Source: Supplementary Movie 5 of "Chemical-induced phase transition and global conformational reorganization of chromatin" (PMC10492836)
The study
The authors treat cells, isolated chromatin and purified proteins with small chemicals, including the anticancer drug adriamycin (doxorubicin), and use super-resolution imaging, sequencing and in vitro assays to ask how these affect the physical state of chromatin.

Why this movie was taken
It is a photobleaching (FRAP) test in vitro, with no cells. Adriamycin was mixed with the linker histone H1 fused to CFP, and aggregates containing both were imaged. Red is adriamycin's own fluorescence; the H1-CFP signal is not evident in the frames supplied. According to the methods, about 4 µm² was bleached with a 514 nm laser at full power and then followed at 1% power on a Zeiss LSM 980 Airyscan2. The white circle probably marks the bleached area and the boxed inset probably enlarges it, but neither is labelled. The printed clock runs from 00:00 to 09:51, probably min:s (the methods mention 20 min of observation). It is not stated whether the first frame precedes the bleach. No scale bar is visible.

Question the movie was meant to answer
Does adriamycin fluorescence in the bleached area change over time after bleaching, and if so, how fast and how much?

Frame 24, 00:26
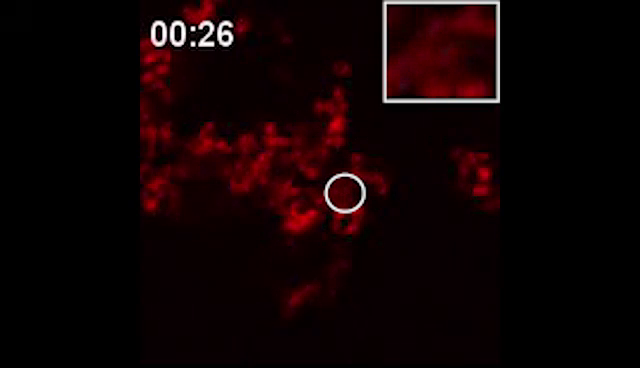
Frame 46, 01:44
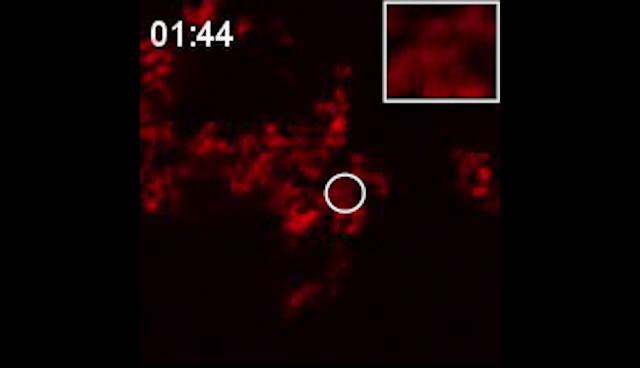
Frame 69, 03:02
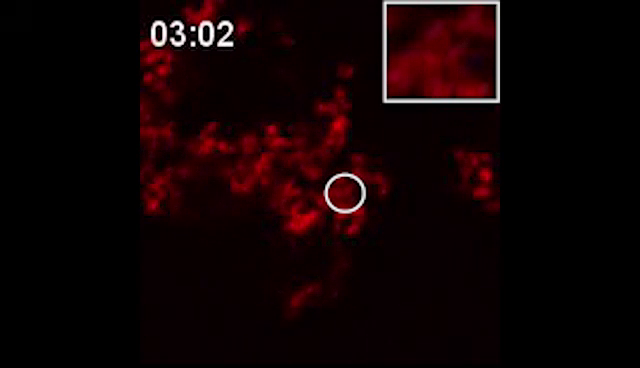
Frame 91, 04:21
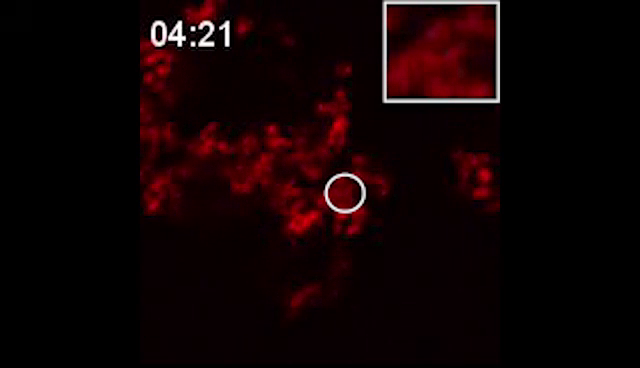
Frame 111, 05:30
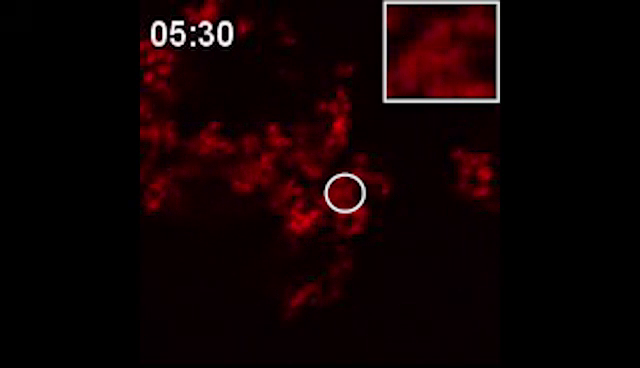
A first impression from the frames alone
Part of the drug is exchangeable inside a scaffold that does not flow. Seen in frames: the patch goes dark between 00:17 and 00:26, then brightens quickly at first and more slowly later, and stays incomplete when the material is followed. The branches never fuse or round up. Established: a free small molecule would refill such a patch in well under a second, so the minutes-long return implies repeated binding, hindered passage or a scarce free pool. Inference: a gel-like or solid H1-drug framework hosts a mobile drug population and a much slower one. Recovery of a small guest does not by itself show that the aggregate is liquid, because the guest and the scaffold may have very different mobilities.

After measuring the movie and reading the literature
Bleached drug slowly returns to unchanging histone clumps
In the one bleached spot filmed, the drug's glow creeps back over minutes while the histone-drug clump keeps its shape; the paper already reports this slow return and a gel-like material, and the movie cannot show whether some of the drug is stuck.

Doxorubicin and the linker histone H1 form branched aggregates. Does the drug move within a framework that does not flow, and as two populations?

The tests that would decide this are missing. H1-CFP was not bleached, no fixed aggregate was bleached, no spot was bleached twice, and the movie ends before a plateau. Everything below rests on one bleached spot.

The return of signal is real. At frame 24 the patch drops to half its brightness while 30 unbleached patches hardly change. It then brightens, reaching half of its final rise at about 115-120 s in most tracked variants and 142-146 s in a fixed circle; the paper gives 138 s. The aggregate keeps its shape.

How much returns depends on following the material, because the field drifts. A stationary circle suggests 84% of the loss is regained; tracking gives 59%, and 57-75% across 18 variants. With local tracking none of 30 control patches rises more than 3%, against 27% in the bleached patch. One control patch did appear to rise by up to 26% under a cruder global track, so the local track matters.

Slow exchange of bound drug in an aggregate that shows no visible flow is the best description. Doxorubicin diffuses at hundreds of square micrometres per second in gels, so free drug would refill the spot in milliseconds. That binding or a scarce free pool limits the return is inference; a reversible dark state is not excluded.

A second, much slower drug population is not shown. A one-population curve lies within 2 AIC units of the best fit in 18 of 18 variants, although two exponentials win narrowly in the 9 reference-corrected ones. Complete eventual recovery is not shown either: that model is rejected in 12 of 18 variants. The signal is still rising at the end, so incomplete recovery at ten minutes is not an immobile share.

The source paper already reports slow recovery and a gel/solid-like property for this movie, and a reviewer noted that drug exchange reflects reversible binding, not a liquid. It also shows aggregates joining by expansion, so absence of fusion applies to this field. A mobile guest in an arrested scaffold is published, with the scaffold measured, for spidroin gels. In Movie 2 the drug recovers in two of two cells, faster.

What is left is a caution: the fixed circle overstates recovery here, and no mobile fraction should be read from it. Bleaching H1-CFP and drug together, with drift correction, over the full 20 minutes, would settle the rest.

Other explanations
1. Two drug populations, one nearly immobile. Test needed: a plateau or second bleach; cannot be run. For: 0.57-0.75 regained by 9.5 min; two exponentials beat a single exponential by 3-7 units in several raw variants, and are the best fit in all 9 reference-corrected variants by small margins (0.2-1.8 units over the best one-population curve). Against: those margins are small, and the signal is still rising. About 0.3.

2. Drift brings unbleached material into the circle. For: 0.84 regained in the fixed circle against 0.59 tracked. Against: the tracked rise is about nine times the largest locally tracked control rise. It inflates the apparent extent (0.95 likely as a contributor); as the whole cause, below 0.05.

3. Reversible dark state or dequenching of the drug. Test needed: fixed aggregates or a whole-aggregate bleach; cannot be run. Centre and edge recover together (0.57-0.58), which does not favour inward diffusion, but source pixels are about 5 px wide so the test is weak. About 0.15.

4. Growth or fresh deposition. Against: 0 of 30 tracked unbleached discs rises more than 3%. About 0.05.

5. Axial drift. Final correlation 0.96-0.97 limits it but does not exclude an effect on the endpoint.

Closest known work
Nearest: PMC10492836 (source; opened): same movie, slow recovery and gel/solid-like reading. Left over: only the drift effect on extent and the absence of proof for two populations.

PMC11258780 (opened): in gelled spidroin droplets the small dyes ThT and DroProbe recover slowly and partly while labelled protein does not. Same idea (mobile guest, arrested scaffold) with the scaffold measured; different protein and dyes; mitoxantrone was bleached in fresh droplets, where light triggered gelling.

PMC13645380 (passages): recovery limited by detachment from a network, inferred time 145 s in DNA nanostars. It measures scaffold molecules, not a drug.

PMC10927899 (passages): doxorubicin diffusion of 256-501 µm²/s in gels; the comparison value.

PMC9110345 (passages): doxorubicin mobilises H1 in cells by FRAP of H1c-GFP; in the passages read the drug itself is not bleached.

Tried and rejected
Fixed-circle and inset curves as measures of extent: rejected because of drift. Two exponentials as evidence for two populations: the fast share was small and unstable (0.09-0.34, half-time 9-64 s), and in a check the fast rate sat on its fitting limit; a check reran with free limits (fast share 0.08-0.12). My first version said full recovery of one population fits as well; a check rejected that in 12 of 18 variants, so it is withdrawn. On fixed-circle curves the diffusion model with full recovery fails badly (94-121 AIC units). Possible leakage of the white ring into the shifted disc was checked by masking; small discs gave the same answer. Centre-versus-edge recovery: too coarse. Neighbour depletion: no clear trend beyond the control decline. Script failures: a check (rerun as 10) and part of a check. Movie 2's inset lags its main panel in cell 1, so insets were not used there.

